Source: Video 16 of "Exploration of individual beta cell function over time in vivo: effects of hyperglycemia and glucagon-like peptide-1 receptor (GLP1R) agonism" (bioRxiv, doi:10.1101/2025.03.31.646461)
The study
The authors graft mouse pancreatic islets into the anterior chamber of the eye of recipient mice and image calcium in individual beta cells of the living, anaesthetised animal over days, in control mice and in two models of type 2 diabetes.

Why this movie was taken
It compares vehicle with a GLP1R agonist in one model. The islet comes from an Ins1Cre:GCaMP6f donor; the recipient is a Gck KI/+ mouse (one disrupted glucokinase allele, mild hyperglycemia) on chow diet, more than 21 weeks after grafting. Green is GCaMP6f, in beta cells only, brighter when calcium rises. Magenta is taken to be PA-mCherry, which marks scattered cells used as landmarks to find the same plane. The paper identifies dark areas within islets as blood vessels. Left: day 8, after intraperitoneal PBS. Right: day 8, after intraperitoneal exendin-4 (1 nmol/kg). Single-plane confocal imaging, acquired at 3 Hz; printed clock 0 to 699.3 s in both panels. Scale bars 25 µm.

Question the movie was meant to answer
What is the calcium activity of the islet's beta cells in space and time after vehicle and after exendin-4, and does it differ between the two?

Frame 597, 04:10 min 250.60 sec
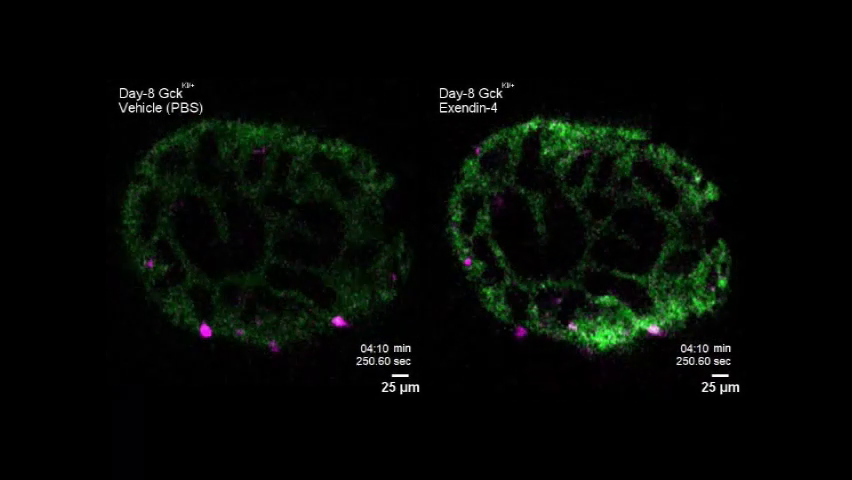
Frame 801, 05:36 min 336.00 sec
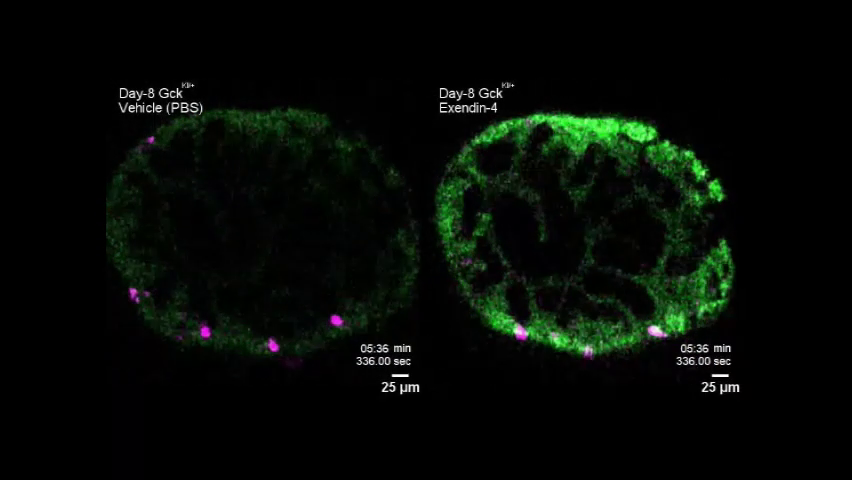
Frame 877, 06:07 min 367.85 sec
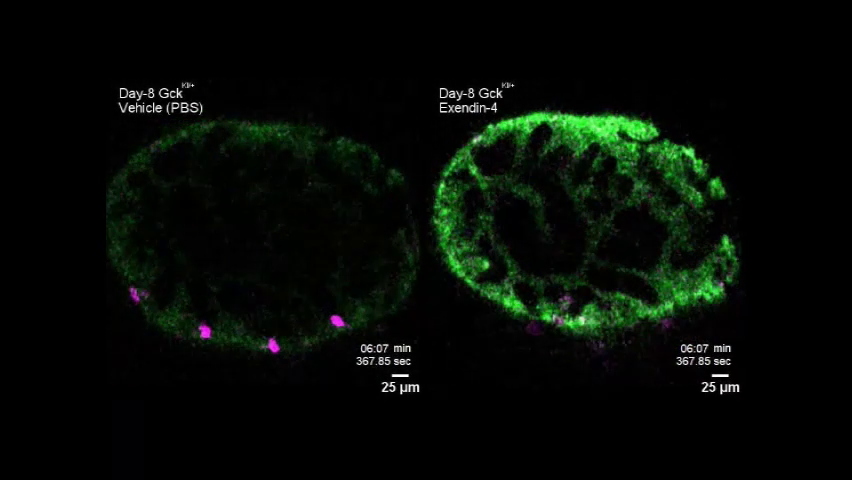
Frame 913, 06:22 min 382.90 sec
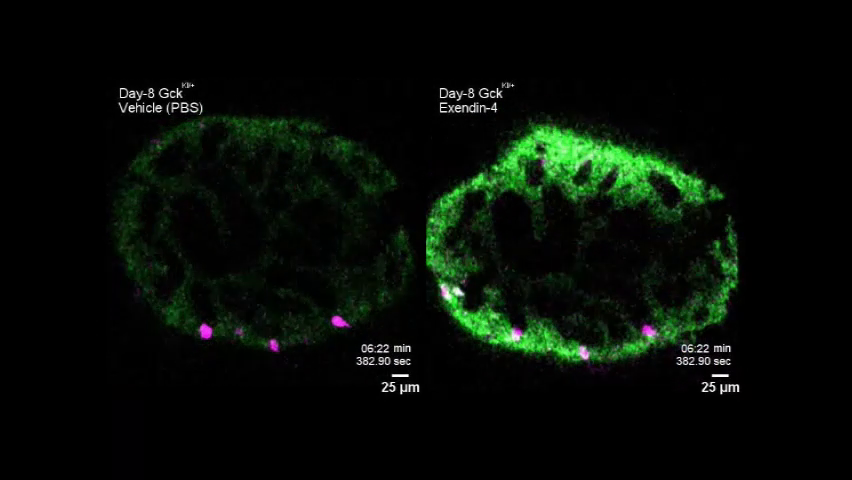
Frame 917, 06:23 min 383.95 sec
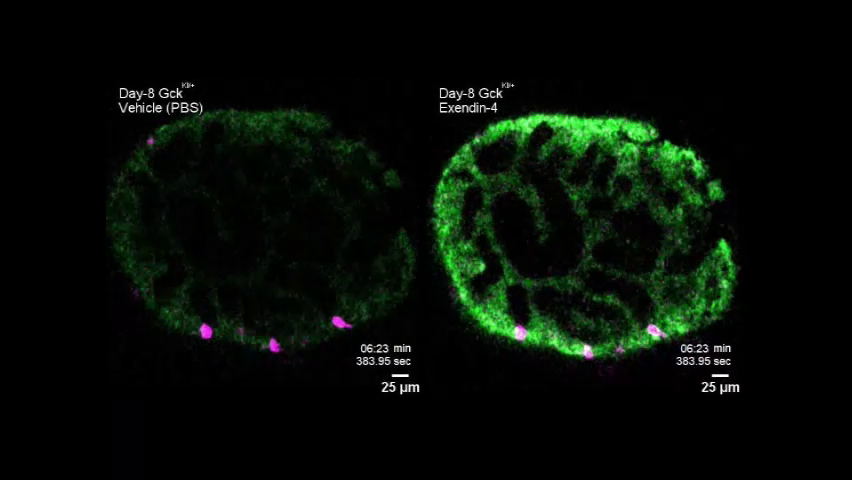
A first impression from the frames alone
A roughly 30 s rhythm persists while the extent of recruitment changes. Seen, as timed in the notes: pulses begin near 206, 237, 266, 295, 322-327 and 350 s, so timing is fairly regular although the first and last two are near-complete and those between are regional. Inference: the clock and the spread may be separate. Some tissue keeps time while the neighbours' excitability decides how far each pulse goes. The summary notes a similar period, about 30 s, in a control-mouse islet given vehicle (Video 14), so exendin-4 may be permitting a rhythm like the control one rather than creating a new one.

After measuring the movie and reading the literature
Islet pulses keep time while their spread varies
In one grafted islet of a mildly diabetic mouse given exendin-4, five calcium pulses came about every 30 seconds; the first and last crossed nearly the whole margin, while the middle three covered about half of it and left one side silent.

What cannot be said comes first: with five pulses in one islet, independence of clock and spread was not demonstrated. Interval against area is inconclusive, and single-cell traces were not made.

Beta cells in an islet normally fire calcium pulses that sweep the whole tissue. In this grafted islet of a mildly hyperglycemic mouse, the vehicle recording shows none. After exendin-4 there is a high phase, a run of discrete pulses, a second high phase, and a long silence.

The run is real. The earliest regional onsets fall at 205.5, 235, 263, 293.5 and 327.5 s, and a plateau begins at 350.5 s; mean interval 29 s, CV 0.14. Two of five pulses involve 90-100% of the tissue mask and three of five about 55%, against 0-19% in a silent stretch. The left margin skips all three middle pulses, then rejoins the fifth within 1.5 s of the earliest region. Focus, judged by landmarks, explains little of this.

Several measurements count against a neat clock. Only three of eight regions are individually regular (CV 0.15 or less). The lower right has no separable third pulse. The earliest site moves between the lower right and the top, with a 7 s mismatch at the fourth pulse. An 18 s dead time alone gives this regularity 7% of the time. Coupled foci with a common recovery time and patchy recruitment is the simplest account, but the cause of the varying extent is untested.

The first reader's comparison with the control cuts both ways. That islet pulses every 31.8 s with vehicle but every 22.0 s under exendin-4, so the like-for-like control does not match. A better comparison is Video 9, day 0 without drug, whose vessel pattern looks like the same islet. A thin top strip flashes near 250, 276, 305 and 336 s without recruiting the rest, though timing there is irregular outside this run. None of four other movies analysed repeats the full pattern; two of four contain a ~30 s period.

The paper plots this trace in Fig. 3J(ii) and group frequencies in SFig. 2E, and describes abortive waves rescued by exendin-4; it does not compare timing with recruitment. The nearest known work, in slices, already shows exendin-4 enlarging local beta-cell waves (PMC10826511) and local rises staying local until most cells are active (PMC3554663). What is left is one in vivo example. A useful test would compare interval and active area per pulse over all the paper's Gck KI/+ islets.

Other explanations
1. Ordinary refractoriness with no separate clock (30% as the whole story; overlaps with the above). FOR: with an 18 s dead time, random firing is this regular with P=0.07; events last about 15-20 s. AGAINST: P=0.0006 with no dead time and 0.011 with 12 s. Not decided.
2. Independent regional oscillators pooled into a rhythm (12%). FOR: 7 s mismatch at P4, merged lower-right P2/P3, an extra upper-right hump near 283-290 s, only 3 of 8 regions individually regular. AGAINST: those three hold CV 0.11-0.15 and all 8 regions rise within 1.5 s at P5.
3. Motion or focus (under 5%). FOR: 15-59% of frames rejected; landmark r=0.29. AGAINST: size of the signal change, no pulses in the vehicle panel, and the published trace shows the same bumps.
4. Exendin-4 sets the period. FOR: the control islet goes from 32 to 22 s, and the vehicle panel here has no pulses. AGAINST: short ~30 s run without drug in Video 9. Cannot be excluded with one islet per condition.

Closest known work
Nearest: PMC10826511 (opened at passages). Exendin-4 in mouse slices turns local, less coherent waves into larger, coordinated ones and lowers interval variability. Differs: in vitro, normal mice, faster rhythm (0.056 Hz), frequency rises 20-32%. 
PMC3554663 (opened at passages): local calcium rises are not communicated through the islet until most cells are active; essentially the proposed mechanism, in slices.
PMC5743929 (opened at passages): wave sizes range from local to global; no drug, no timing against size in the passages read.
PMC11820133 (opened at passages): peripheral leaders change between oscillations; glucokinase activation lengthens the period and stabilises the wave axis; isolated islets.
PMC11177084 (opened at passages): loss and drug rescue of waves in eye-grafted islets of obese mice, by a glucagon analogue.
Left as new: a pulse-by-pulse description, in one Gck KI/+ host in vivo, of similar intervals with changing extent.

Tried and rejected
First registration call failed on a library argument. Pooled-trace peak detection in Video 16 gave intervals of CV 0.98 because slow plateaus dominate. Interval-area independence: inconclusive at n=5. Video 9 events at 197, 218, 519, 586 and 640 s were not used for extent because landmarks show focus shifts. Core recruitment not used: too few core pixels. Searches on Cx36 or in vivo period against extent gave nothing closer.

